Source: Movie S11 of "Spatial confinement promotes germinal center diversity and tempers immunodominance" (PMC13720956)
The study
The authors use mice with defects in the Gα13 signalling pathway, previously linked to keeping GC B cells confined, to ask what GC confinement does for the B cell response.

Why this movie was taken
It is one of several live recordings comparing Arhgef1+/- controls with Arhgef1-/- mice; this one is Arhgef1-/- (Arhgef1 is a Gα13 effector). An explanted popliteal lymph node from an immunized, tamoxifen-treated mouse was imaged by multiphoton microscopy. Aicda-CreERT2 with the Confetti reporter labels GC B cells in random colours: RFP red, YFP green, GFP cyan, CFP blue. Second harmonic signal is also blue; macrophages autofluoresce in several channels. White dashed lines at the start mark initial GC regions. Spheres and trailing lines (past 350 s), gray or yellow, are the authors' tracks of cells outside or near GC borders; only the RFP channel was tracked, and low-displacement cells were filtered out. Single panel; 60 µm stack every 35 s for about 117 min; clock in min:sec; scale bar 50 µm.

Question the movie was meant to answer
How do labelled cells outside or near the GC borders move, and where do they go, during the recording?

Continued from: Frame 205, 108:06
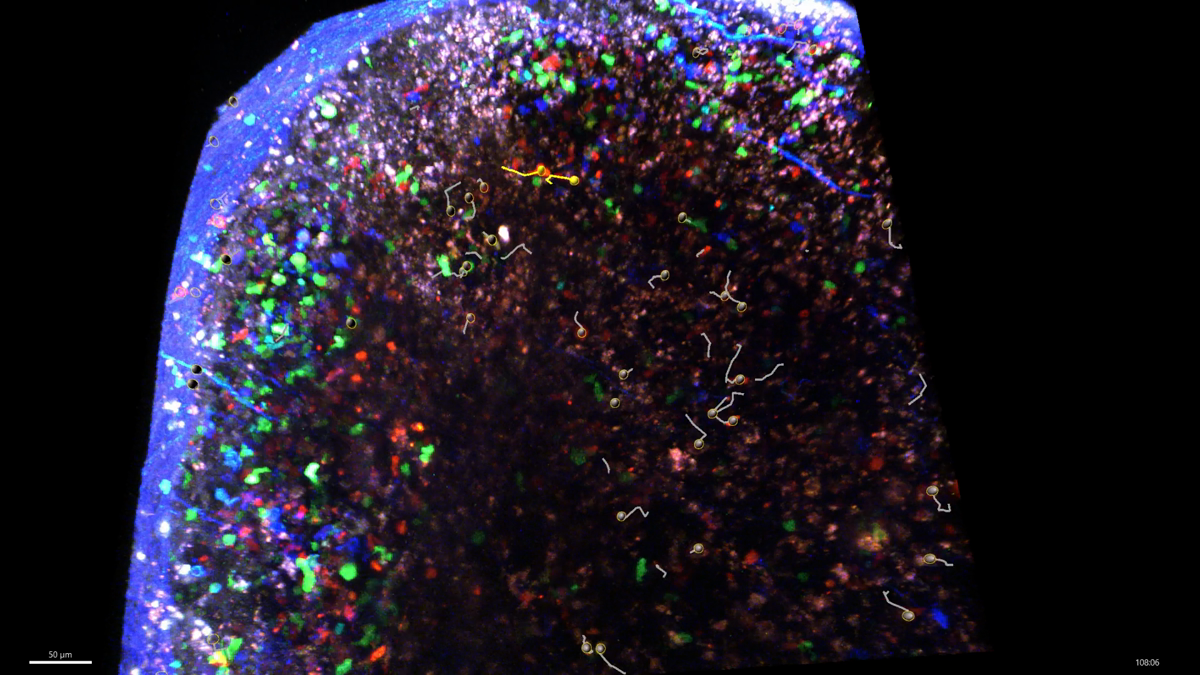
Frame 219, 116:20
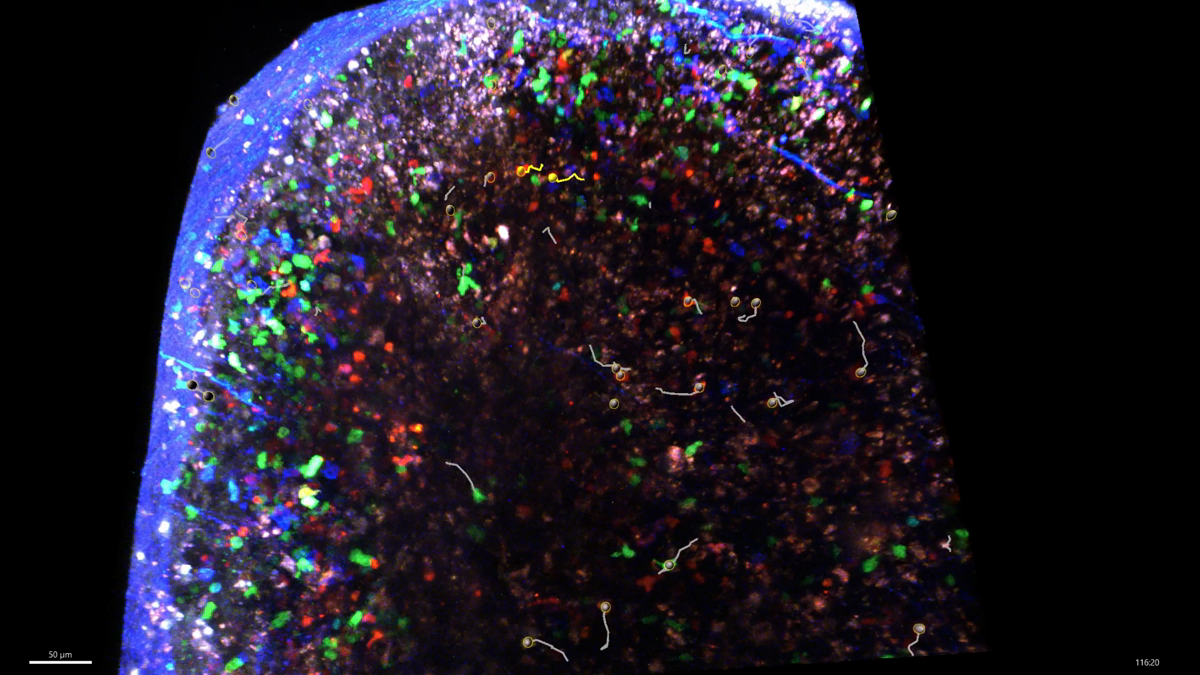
A YFP-bright B cell that had lingered at the left GC's deep edge departs: it separated from the RFP cells there and crawled roughly 50 µm into deeper tissue at 6–7 µm/min, crossing the initial border at about 113 minutes, while those neighbours barely moved. My earlier note read lingering there as stable residence; for this cell it was temporary. The authors tracked it despite its YFP signal, and whether it came from the GC core is unknown. Nearby, another tracked cell crawled about 28 µm the other way, into the dense part of the left GC, so weakened Arhgef1-dependent restraint still permits inward movement.

The two yellow-highlighted cells touched the upper GC's border, the first dipping about 5 µm inside it, then both reversed and went roughly 15–20 µm back. Deeper, two cells ran away from the left GC and one toward it. Over two hours, RFP-labelled area in both GCs fell to about a quarter while YFP-labelled area held, as expected if RFP bleached rather than cells emptied out. Both GCs persist, so confinement looks leaky; judging Arhgef1's contribution requires the control.

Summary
In a germinal center (GC), B cells stay motile but are normally confined, partly by S1PR2–Gα13–Arhgef1–Rho signalling; other work places ARHGEF1 immediately downstream of Gα13 in GC B cells (PMC11362015). Without Arhgef1, labelled cells lay beyond both borders at 0:00 and kept crawling for two hours. They alternated runs, often 6–13 µm/min, with pauses and turns. Runs away from the left GC seemed to dominate until about 25 min and approaches at 36 min, which together fit persistent random crawling.

The clearest events were crossings of the initial borders. The first yellow-tracked B cell began about 10 µm inside the left GC, looped out to its border at 20–30 min, left at about 56–57 min, fell back almost to that border at 69 min, and reached the upper GC's border by about 85–94 min. A second left at about 96 min and reached it by about 108 min. Both GCs persisted. RFP-labelled area in them fell to about a quarter, but YFP-labelled area barely changed, and RFP also faded in control recordings, so the apparent thinning is mainly RFP bleaching, not emptying.

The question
Largely. Outside or near the borders, B cells crawl individually with changing headings; they neither return together nor leave en masse. Traffic crosses the borders both ways. Outward: the two yellow cells, an untracked RFP cell across the left GC's deep border at 67–69 min, and a YFP-bright cell there at about 113 min. Inward: an RFP cell entered the left outline at about 33 min and stayed within it until at least 53 min, and another left beside the first yellow cell and was back by 67 min. The first yellow cell dipped about 5 µm inside the upper outline near 111 min, within the uncertainty set by slow tissue drift; neither visibly joined the dense population. Legends of sister movies use yellow for cells scored as crossing between GCs, which fits these paths. Many tracks ended with destinations unknown. In control recordings (S7–S9) outlying cells also crawl, but I found no yellow tracks; wandering alone is therefore not evidence of lost Arhgef1, and rates need the authors' counts.

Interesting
1. Two B cells took a similar route from the left GC's margin to the upper GC's border (57–94 and 96–108 min). This could allow clones to spread between GCs. The route is fairly certain; lasting exchange is not. Photoactivating one GC and sequencing B cell receptors in both later would test it.

2. At the upper border both cells moved back and forth, the first from about 85 min to the end. A stromal path or weak CXCL13 cue might hold them there; my confidence is low with two selected cells. Labelling stroma, blocking CXCR5 and comparing turning angles with simulated random walks would separate these.

3. Cells deep in the node kept wandering, and several approaching the left GC turned before reaching it. They may respond poorly to GC attractants, or may be memory B cells or plasma cells rather than displaced GC B cells. The turning is clear, but its cause is uncertain. Staining the imaged node for GL7, CD38 and CD138, plus CXCL13 migration assays on sorted cells, would help.

